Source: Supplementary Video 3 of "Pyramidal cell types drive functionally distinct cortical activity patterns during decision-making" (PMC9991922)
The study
The authors label different types of cortical pyramidal neuron in mice, image their activity across the dorsal cortex with a widefield macroscope, and silence them with light, while head-fixed mice do an auditory task: touch handles, hear clicks on the left and/or right, wait, then lick one of two spouts.

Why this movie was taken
It is the example session for intratelencephalic (IT) neurons, which project to other cortical areas and the striatum. PlexinD1-2A-CreER mice were crossed with Ai162 so that IT neurons express the calcium indicator GCaMP6s. One panel shows the dorsal cortex, both hemispheres, through the cleared skull. Colour is ΔF/F, corrected for blood-related signals: red to orange above baseline, black near zero, blue below, scale -10 to 10%. Corrected frames were acquired at 15 per second; playback speed, clock, scale bar, orientation and task events are not shown in the frames seen.

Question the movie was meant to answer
What does the activity of IT neurons look like across the dorsal cortex, in space and time, while a mouse performs the task?

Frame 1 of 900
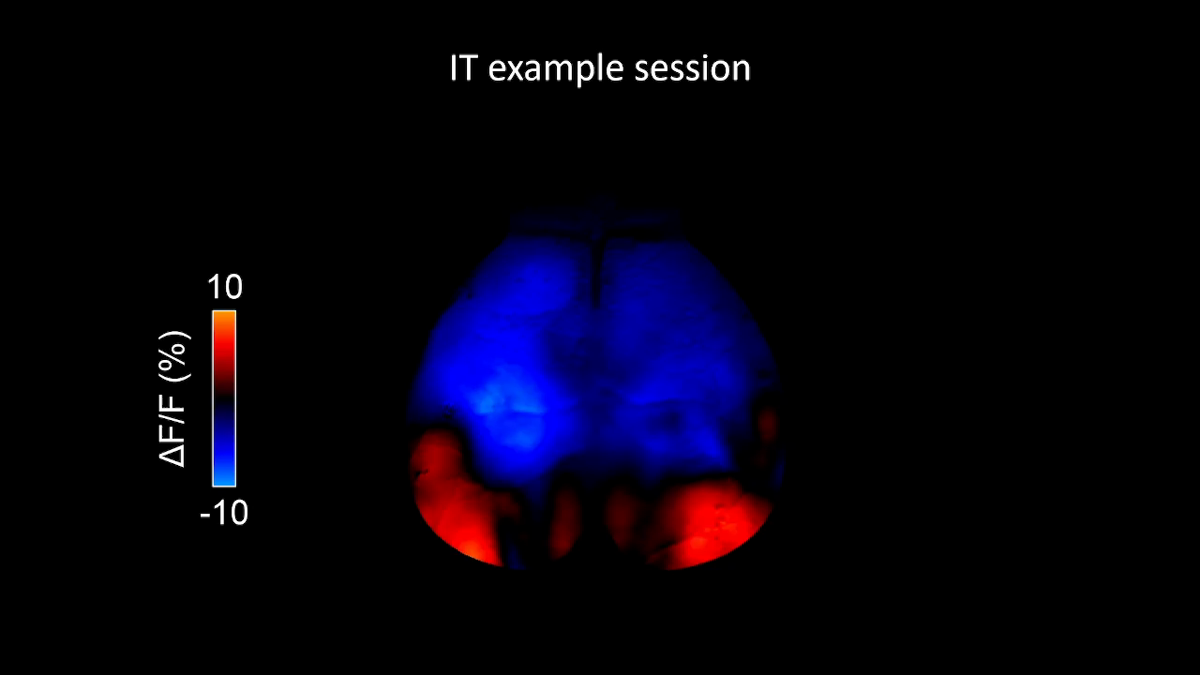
The IT neurons of the dorsal cortex are the system here. In PlexinD1 mice these are mainly layer 2/3 and layer 5a pyramidal cells, whose axons link cortical areas within and across hemispheres and also reach the striatum (PMC8494647). When they fire, calcium enters and GCaMP6s brightens, then fades over hundreds of milliseconds or more, so each pixel reports the pooled, slightly delayed activity of many cell bodies, dendrites and axons. Clicks, handle touch, waiting and licking should engage different areas, and the experiment asks where and when IT neurons join in.

Now the IT population is split front to back, taking the narrower end as frontal. Posterolateral cortex is about 6% above baseline in both hemispheres, probably visual areas; in one hemisphere the activity runs forward along the lateral edge, where auditory or temporal cortex lies. Weaker paired activity sits beside the posterior midline, probably in retrosplenial cortex. Frontal, somatosensory and parietal territory lies below baseline, most deeply (about 7%) in one hemisphere's somatosensory-parietal region. The active zones are roughly mirrored, which would fit callosal coupling or shared input, while the lopsided trough shows that the hemispheres can differ. Below baseline means less fluorescence than the reference, so it may reflect reduced firing, but it does not prove inhibition. With no task marker, this pattern cannot be tied to a trial event.

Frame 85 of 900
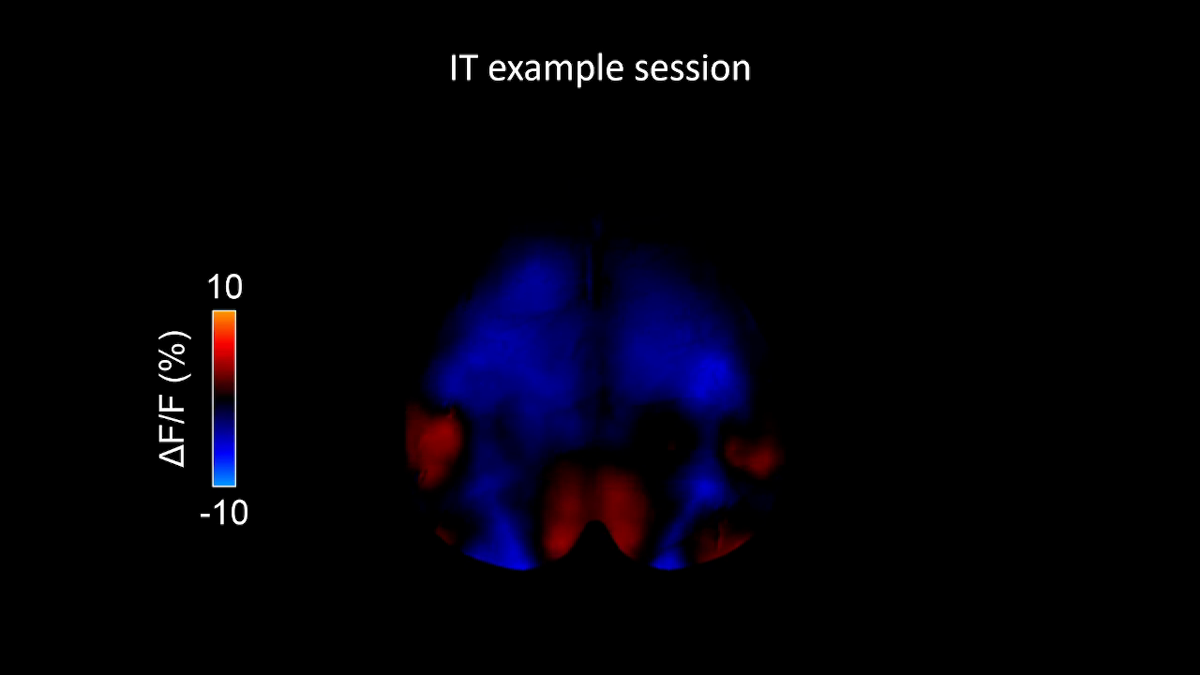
The IT population shifts from a strong, one-sided posterior response to weaker, more symmetric activity beside the posterior midline and at the lateral margins. Visual cortex first intensifies in the hemisphere opposite the deep somatosensory-parietal trough, exceeding the scale top around frame 29 as activity spreads along the lateral margin. It then fades over several tens of frames, and medial visual territory falls below baseline on both sides. This asymmetry suggests a lateralised drive that callosal coupling did not equalise.

Paired, probably retrosplenial, activity comes and goes rather than building steadily. It nearly lapses around frame 20, first in one hemisphere, and again on both sides around 61 to 65, when sensorimotor and midline cortex dip too; it then returns to about 3% by frame 77. Lateral patches persist in both hemispheres and now separate from visual cortex; by position they are probably auditory or temporal association cortex.

The trough holds until about frame 73, then largely lifts within 12 frames, and part of the opposite parietal territory reaches baseline. Such a fast, widespread rise probably reflects shared input, perhaps from movement, touch or arousal, but no task marker distinguishes these. Frontal cortex stays mildly below baseline.

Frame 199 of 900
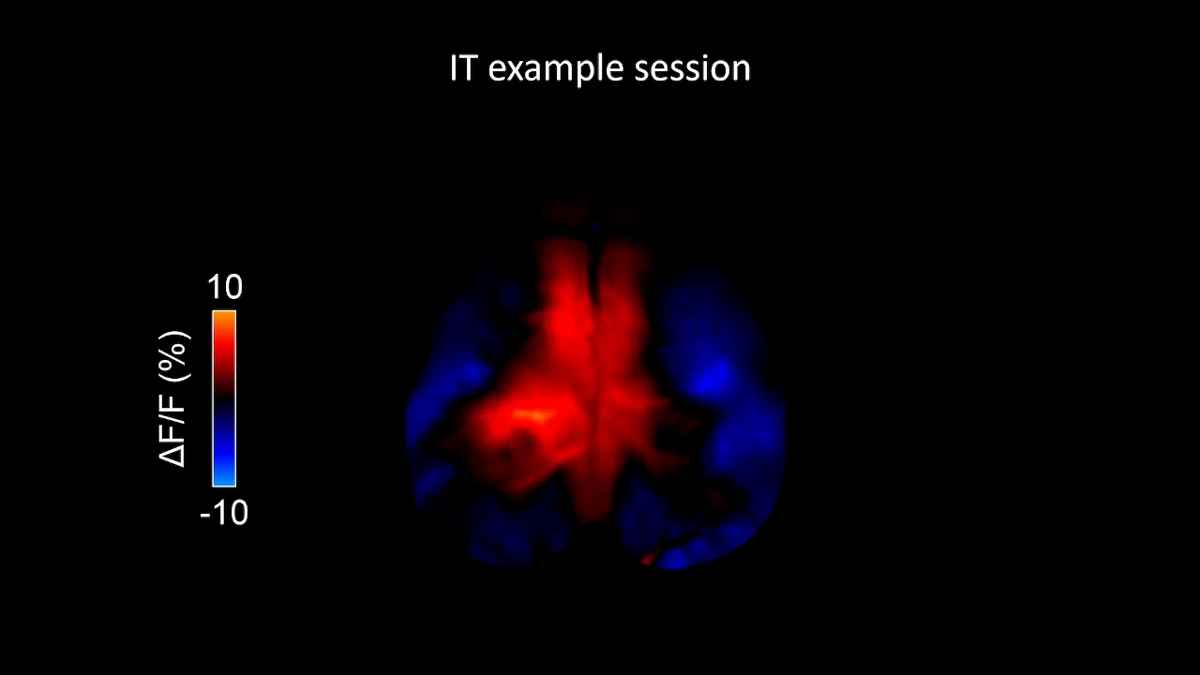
The IT population moves from a front-back split to a medial-lateral one, with medial frontal cortex joining in. Retrosplenial activity first fades and posterolateral visual cortex rises modestly. By frame 142, activity spans parietal and retrosplenial cortex in both hemispheres and runs forward along the midline, probably through secondary motor and cingulate areas. This collapses by frame 180, when retrosplenial cortex falls below baseline, then returns more strongly by frame 199 with visual cortex mostly silent or below baseline.

Recruitment of the same medial axis twice suggests a linked network. In other work, medial frontal, retrosplenial and parietal areas are reciprocally connected, and IT axons could carry that coupling, though shared movement or arousal input would also fit. Visual cortex takes part only the first time, so its involvement is separable.

The second response is stronger in one hemisphere, where active parietal tissue surrounds a weak patch, suggesting area-specific drive. Lateral somatosensory cortex stays mostly below baseline, so the rise is not cortex-wide.

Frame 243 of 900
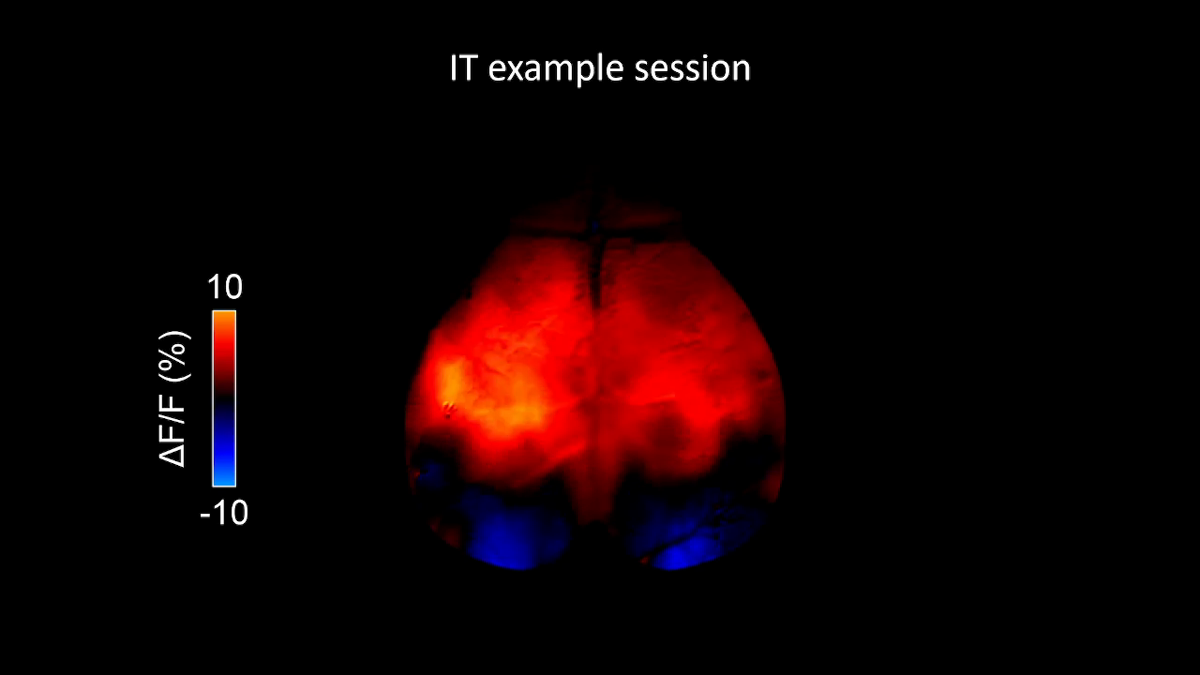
The IT population reverses its opening front-back split: somatosensory, motor and parietal cortex become strongly active while visual cortex stays below baseline. Lateral somatosensory cortex first rises toward or above baseline as the medial response wanes, reaching a low around frame 228. Then, within about 15 frames, activity surges across frontal and somatosensory cortex in both hemispheres.

The surge is strongest in the hemisphere that led the earlier medial response, peaking in lateral somatosensory cortex, probably face or whisker territory, and more medially in probable trunk-limb or parietal cortex. Such a pattern fits movement or touch, with tactile input and motor commands engaging linked areas. Vessel-edge texture appearing with it could reflect slight brain motion, but handle contact, licking and whisking cannot be distinguished.

Visual cortex is already deeply below baseline before the surge and partly recovers during it, which argues against the surge suppressing it. More likely, a shared drive rides on separately regulated visual activity.

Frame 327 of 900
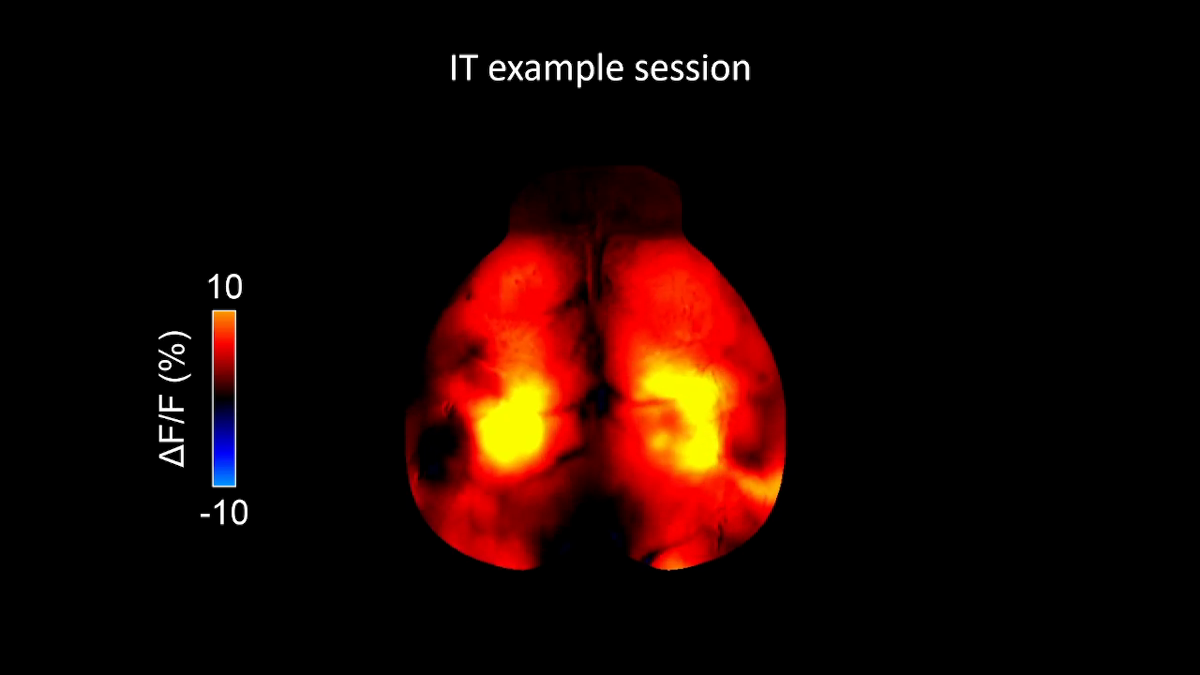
The IT population turns a one-sided sensorimotor surge into sustained, bilateral activity in medial somatosensory and adjoining parietal cortex. By frame 257 the leading hemisphere exceeds the scale top from face or whisker territory to probable trunk-limb cortex. Visual cortex meanwhile rises to or above baseline, which further weakens the idea that the surge suppresses it.

The lateral response then fades, and lateral somatosensory-frontal cortex dips below baseline in both hemispheres by frame 299, while the medial core persists. If frames run one-to-one, this core outlasts simple GCaMP6s decay, implying continued firing, perhaps from limb contact, posture or movement.

From frame 299 the opposite core strengthens, curving around a weaker patch, as lateral and frontal cortex recover by frame 327. This probably reflects renewed drive, with callosal IT axons perhaps contributing. Midline cortex dips as frontal activity rises at frames 257 and 327, but accompanying vessel texture leaves motion or incomplete blood correction possible.

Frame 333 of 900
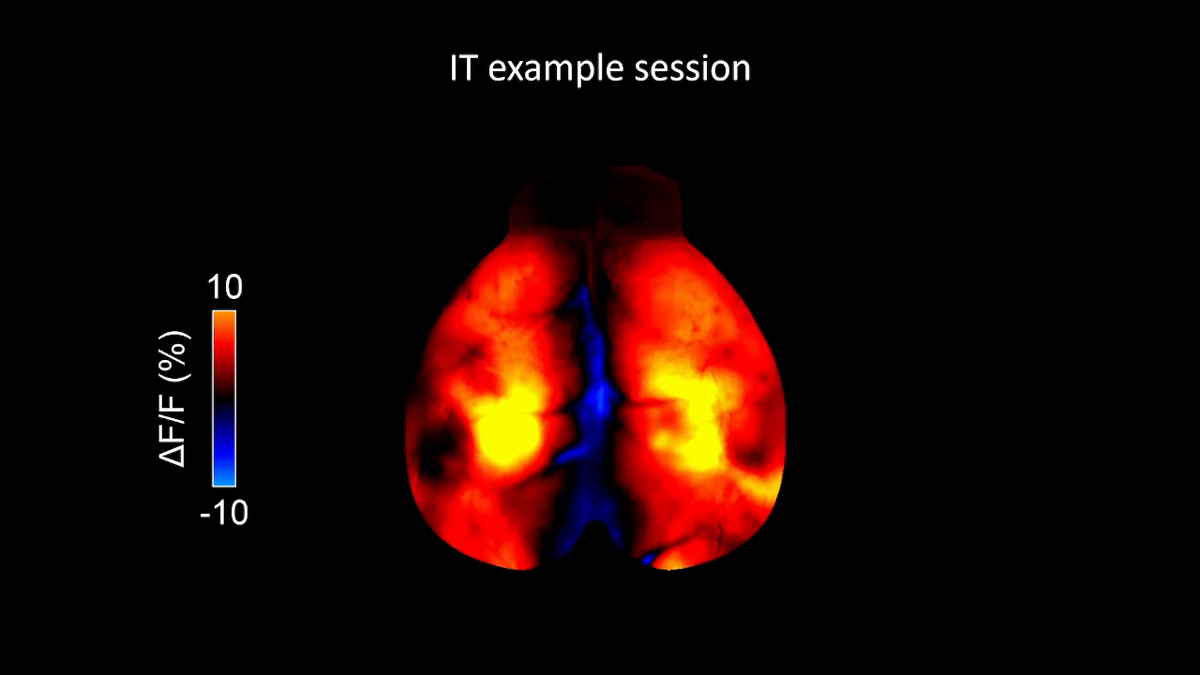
The IT population holds its bilateral medial somatosensory-parietal activity while lateral frontal, probably motor, cortex gains 1 to 2% in both hemispheres. This gradual rise fits continuing sensorimotor drive, though saturation hides changes within the cores. More medial frontal cortex rises with it to frame 331 but then drops by almost 1%.

That late drop and the abrupt midline fall are probably at least partly vascular. At frame 331 the midline sits near baseline; by frame 333 a sharply bounded strip has fallen about 4% and lies well below it, while a milder loss edged by vessels spreads into medial cortex on both sides. The strip follows the expected course of the superior sagittal sinus, with a side branch like a draining vein and a fork at the back, rather than a cortical area. If frames run one-to-one, GCaMP6s would clear too slowly for such a sudden fall. A sudden brain shift or change in venous blood, perhaps during body movement, could escape the blood correction, and sharper vessel lines across active cortex support this.

The earlier midline dips at frames 257 and 327 are therefore also weak evidence for IT silencing.

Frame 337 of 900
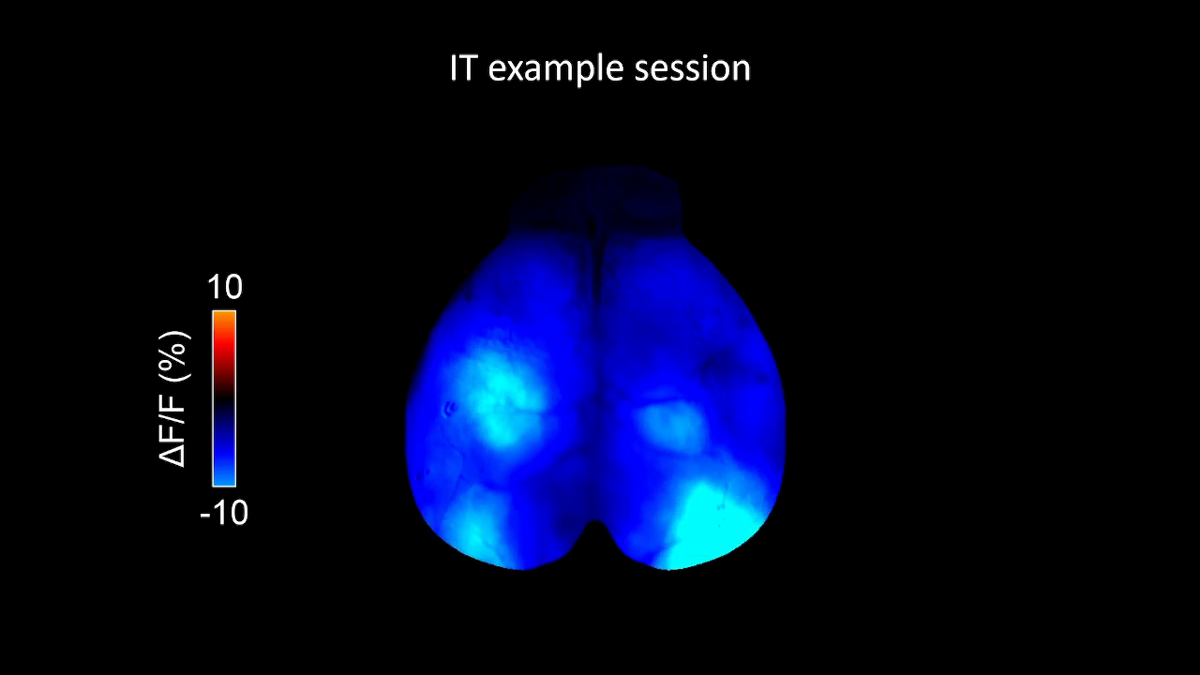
The IT population now appears in a different, low state, probably because the movie has jumped to another time or trial rather than because the cortex shut down. Activity is unchanged from frames 333 to 335, then nearly every area falls below baseline by frame 337. GCaMP6s would probably clear too slowly for this, and true silencing should leave a fading tail in the saturated sensorimotor cores. The repeated frames also weaken timing arguments that assume one-to-one frames.

Within the new state, IT fluorescence is lowest in visual cortex, especially in one hemisphere, and in medial somatosensory-parietal cortex, especially in the other; frontal and retrosplenial cortex are less depressed. This could reflect lower sensory or movement-related drive, perhaps during quiet waiting, but residual blood signal or a baseline offset remains possible. The overlap with the earlier active cores suggests that these areas have wide activity ranges.

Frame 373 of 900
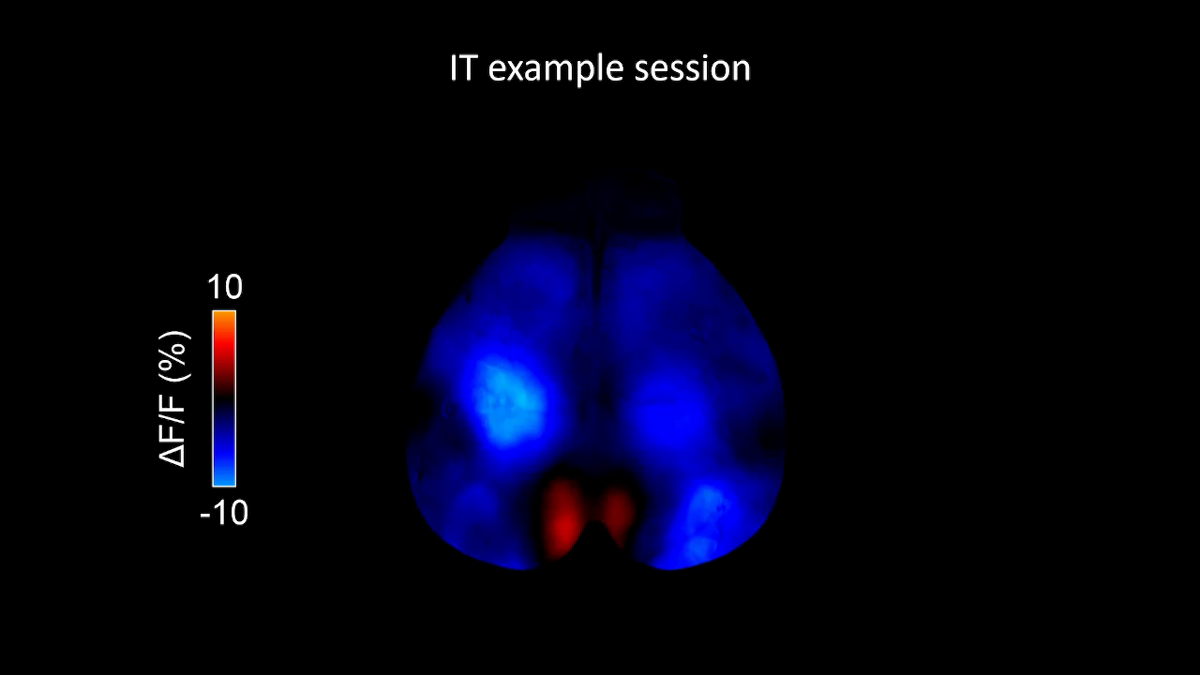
The IT population emerges from its low state unevenly, with retrosplenial cortex becoming the only clearly active territory. After little change to frame 343, most areas drift toward baseline and vessel texture fades, so part of this lift may be a clearing blood or motion offset. Retrosplenial cortex recovers further: it nears baseline by frame 355, pauses, then climbs well above it between frames 367 and 373. A uniform offset cannot explain this local, paired rise, so renewed IT firing is more likely.

The hemisphere with the deeper somatosensory-parietal trough leads slightly and responds more strongly, about 4% against 2%, while the other follows, consistent with shared input or callosal coupling. That trough lifts by only about 1.5% and stays near -10%, and its counterpart recovers by about 3% but remains well below baseline, so low sensorimotor drive probably continues, as in quiet waiting. Visual cortex partly recovers yet stays below baseline, so retrosplenial IT cells need not follow visual activity. Lateral patches, probably auditory or temporal, gain about 5% but only approach baseline, giving no clear evidence of a click response.

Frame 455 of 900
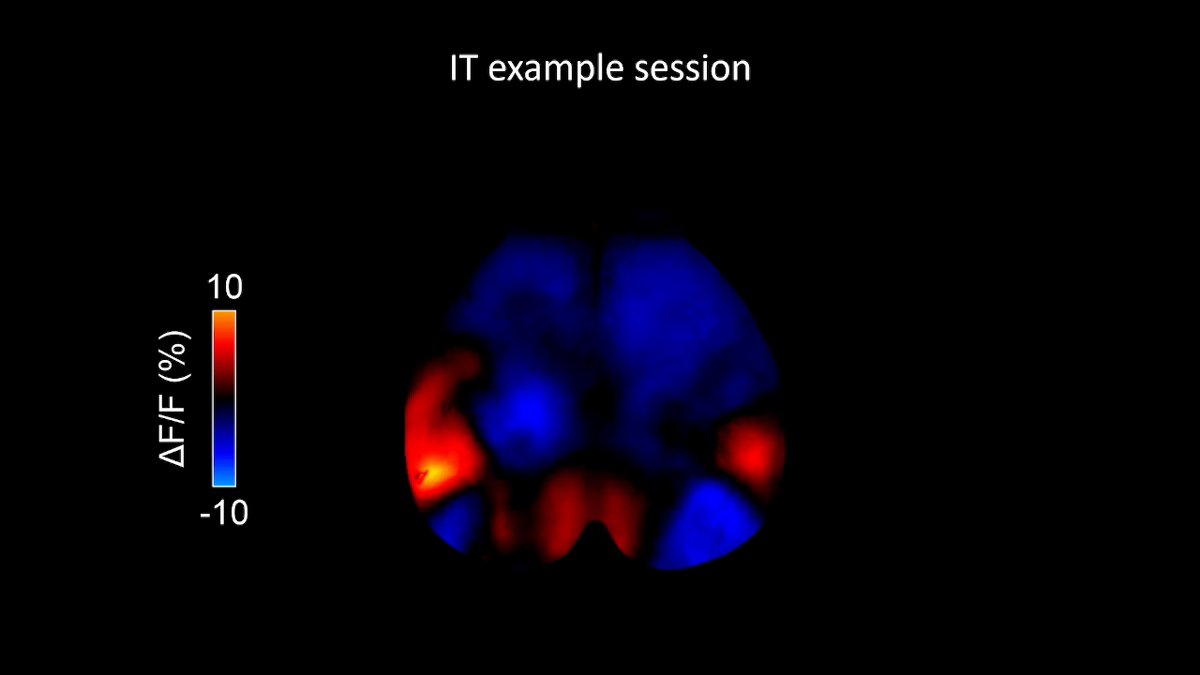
The IT population sustains a growing lateral response while retrosplenial activity repeatedly comes and goes, so the two need not share every drive. The lateral patches, probably auditory and temporal cortex, rise above baseline in both hemispheres by frame 387 and strengthen to frame 455. The build-up is larger in the hemisphere with the somatosensory-parietal trough, where it reaches about 9% and spreads forward, perhaps into secondary somatosensory cortex. Repeated clicks summed by slow GCaMP6s could contribute, and one-sided clicks could favour one hemisphere. However, about 70 frames would be over 4 s if frames run one-to-one, longer than the 1.7 s click sequence of a similar task (PMC7179949), so clicks alone explain it only if playback is slowed; arousal, movement or anticipation remain possible.

Retrosplenial cortex peaks near frame 387, nearly collapses by about 400, returns at 414, falls again by 428 and recovers by 455. Parietal and medial frontal cortex deepen with the second fall and lift with the final recovery, supporting shared medial input, although vessel texture allows some blood or motion contribution. Visual cortex in the trough hemisphere also sinks to about -9% near frame 429 while the neighbouring lateral patch grows, so the two are driven differently. Frontal cortex stays below baseline, giving no sign of strong lick-related IT recruitment.

